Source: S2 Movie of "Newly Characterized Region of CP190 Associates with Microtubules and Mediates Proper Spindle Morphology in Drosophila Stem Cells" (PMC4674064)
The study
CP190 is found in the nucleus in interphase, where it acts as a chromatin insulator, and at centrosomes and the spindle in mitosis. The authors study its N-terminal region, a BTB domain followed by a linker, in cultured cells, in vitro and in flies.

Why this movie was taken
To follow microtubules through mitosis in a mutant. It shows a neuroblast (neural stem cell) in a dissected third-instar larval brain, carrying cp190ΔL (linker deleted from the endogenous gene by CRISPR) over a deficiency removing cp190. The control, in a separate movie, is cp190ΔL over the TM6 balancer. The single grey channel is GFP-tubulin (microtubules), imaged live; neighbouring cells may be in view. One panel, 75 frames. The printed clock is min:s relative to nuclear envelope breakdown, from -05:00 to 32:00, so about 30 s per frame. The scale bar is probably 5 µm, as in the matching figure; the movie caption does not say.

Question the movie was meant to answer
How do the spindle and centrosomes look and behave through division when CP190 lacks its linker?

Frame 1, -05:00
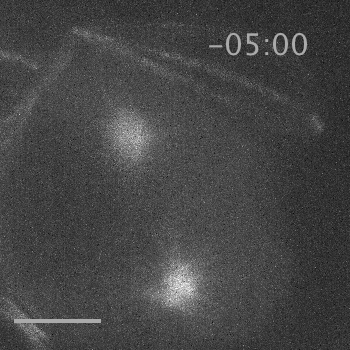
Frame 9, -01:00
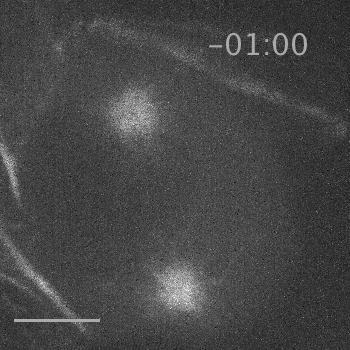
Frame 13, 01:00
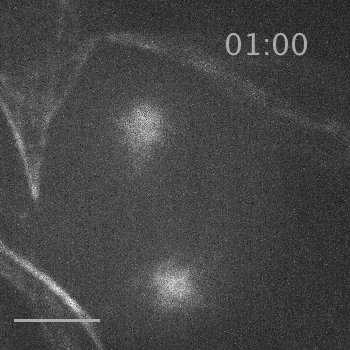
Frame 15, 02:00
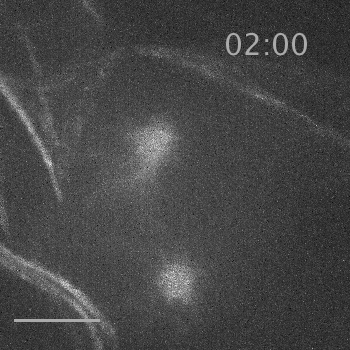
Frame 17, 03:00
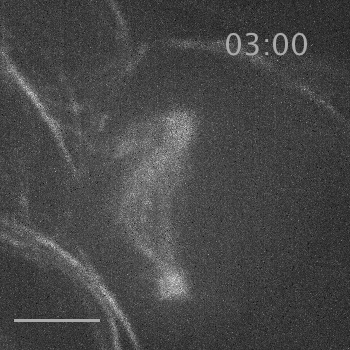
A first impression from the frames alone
Centrosomes sit on one flank of the nucleus and the spindle then bows toward the former nuclear side. Seen: until breakdown the tubulin-poor nuclear area lies wholly to one side of the line joining the asters. The spindle formed by 03:00 bulges toward that same side, by about 3.3 to 3.5 µm at 05:00 to 06:30. The asters are not close together (about 9 to 10.5 µm), so the fault, if there is one, is their angle around the nucleus rather than simple failure to part. Inference: fibres bend to reach chromosomes that begin off the pole-to-pole axis. Known: fly centrosomes normally approach opposite sides of the nucleus before or during breakdown. Whether CP190's linker is needed for this placement is not settled by one cell.

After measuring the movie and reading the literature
Spindle bows toward where the nucleus had been
In one mutant fly neural stem cell both centrosomes face one side of the nucleus in the imaged plane and the spindle is bent toward the old nuclear side from its first minutes, but in the only other mutant movie the spindle starts straight and later bends away from that side, so the link is seen in 1 of 2 mutant cells.

The claim fails its only repeat. In S3, the one other mutant movie, the asters seem to lie on one flank of the nucleus, but the spindle starts straight and later bows to the opposite side. What follows is therefore one cell of two. The deciding tests, 3D position, chromosome and envelope markers, and correlation across cells, cannot be run on these files.

In S2 the geometry is real within the imaged plane. Before breakdown the tubulin-poor nucleus lies left of the line joining the asters in 10 of 10 frames, its near edge 1.3 µm clear on average; narrower windows reduce this to about 0.9 µm but do not reverse it. The area fills with tubulin from 00:00 to 01:00, and fibres from the upper aster grow into it at 02:00-02:30. From the first measurable spindle the midline is displaced to the same side: 2.1 µm at 02:30, 3.3 at 05:00, 3.5 at 06:00, with about 0.25 µm uncertainty from pole placement. The bend is thus present at assembly. It shrinks to about 1 µm by 20:30 after the upper pole moves toward the bowed side. That fibres bend to reach off-axis chromosomes is an inference; no chromosome is visible.

Several results go against it. The control nucleus is also eccentric, though the chord crosses it, and its spindle is straight. The S2 bow deepens partly because the upper pole moves away from the nuclear side. In S3 the bow is 0.06 µm at 10:00 and -2.4 to -2.6 µm at 12:30-13:30, once the spindle is some 14 µm long. That fits a long soft spindle or loose poles better. S3's nuclear side is itself uncertain: the darker flank is clear in frames 9-13 but not in 15-21.

The paper already reports curved spindles (5/8 against 2/11), centrosome detachment and off-centre chromosomes, and Fig 8C prints this cell. S6 Fig shows only the allele. I did not find centrosome placement around the nucleus analysed. In human cells such placement is measured and regulated, and fly spermatocytes build spindles over the nuclear area away from asters. What is left as new is a single-cell association between the nuclear side and the early bow.

As a side finding, S3's printed clock differs from Fig 8C by roughly eight minutes, so its timing should not be compared directly with the others.

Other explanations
1. Soft or over-long spindle, faulty force balance (authors' suggestion). For: fits S3, straight until about 12 µm long and bowed at 14-16 µm. Against in S2: bow present at 7-9 µm at 02:30-03:00. As main cause in S2 0.3; better account of S3. Untested. 
2. Poor pole attachment, poles slipping off the axis. For: paper reports detachment; the upper S2 pole is hooked at 08:30-11:30; upper pole movement deepens the bow. Against: midline is already displaced at 02:30. As main cause 0.15. Untested. 
3. Depth effect: nucleus passes under or over the chord. For: single plane or projection, no z. Against: both asters and the nuclear hole are visible together and the earliest fibres go to the dark side. About 0.2 that the one-sidedness is only this. (A statement about the observation's 3D meaning, not exclusive with 1-2.) 
4. Ordinary neuroblast geometry. For: control nucleus is eccentric too. Against: control near edge is across the chord, about -0.8 to -1.5 µm against +0.9 to +1.3 in S2 depending on window. One cell each, so normal variation is not excluded.

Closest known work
Nearest opened: PMC4674064 (source): same cell, same curved spindle; what is left is the placement of the nucleus beside the chord and the same-side early bow, in one cell. 
PMC10791920 (opened in passages): RPE-1 cells, 3D centrosome-nucleus-centrosome angle at envelope permeabilisation, controlled by LINC and dynein; same geometric idea, human cells, no lasting bow in the passages read. 
PMC8014196 (review, opened in passages): incompletely separated centrosomes at breakdown raise missegregation. 
PMC317275 (opened in passages): fly spermatocytes with asters kept away from the nucleus form spindle arrays over the nuclear area; in 72% of asp cells astral microtubules still reach the spindle and poles and asters align. Closest for spindle forming where the nucleus was; meiotic and partly acentrosomal. 
PMC3971751, Ensconsin and centrosome separation in fly neural stem cells: title only, from a reference list; could not be opened, a lead that could lower novelty. 
PMC9210305, centrocortin, fly embryos: abstract only.

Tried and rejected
Circle fit to the nucleus: radius hit its search limit in most frames and in S3 it jumped between two dark areas; not used. S3 near edge: +1.2 to +2.7 µm in frames 9-13, but asters only 6-7 µm apart flood the profile; in frames 15-21 the lower-left flank is no darker than the upper-right (for example 78.9 against 78.2 in frame 17, 87.9 against 78.4 in frame 21), so S3 nuclear side rests on frames 9-13 and the eye. Control frame 11 edge is unstable: +0.53 to +1.16 with a wide window, -0.8 to -1.1 with narrow ones. Control frames 5-6 not used because its asters were still moving apart. Angle at the nuclear centre not reported: far edge near the image border, no depth. Literature searches found no direct statement that off-axis chromosomes bend the spindle.

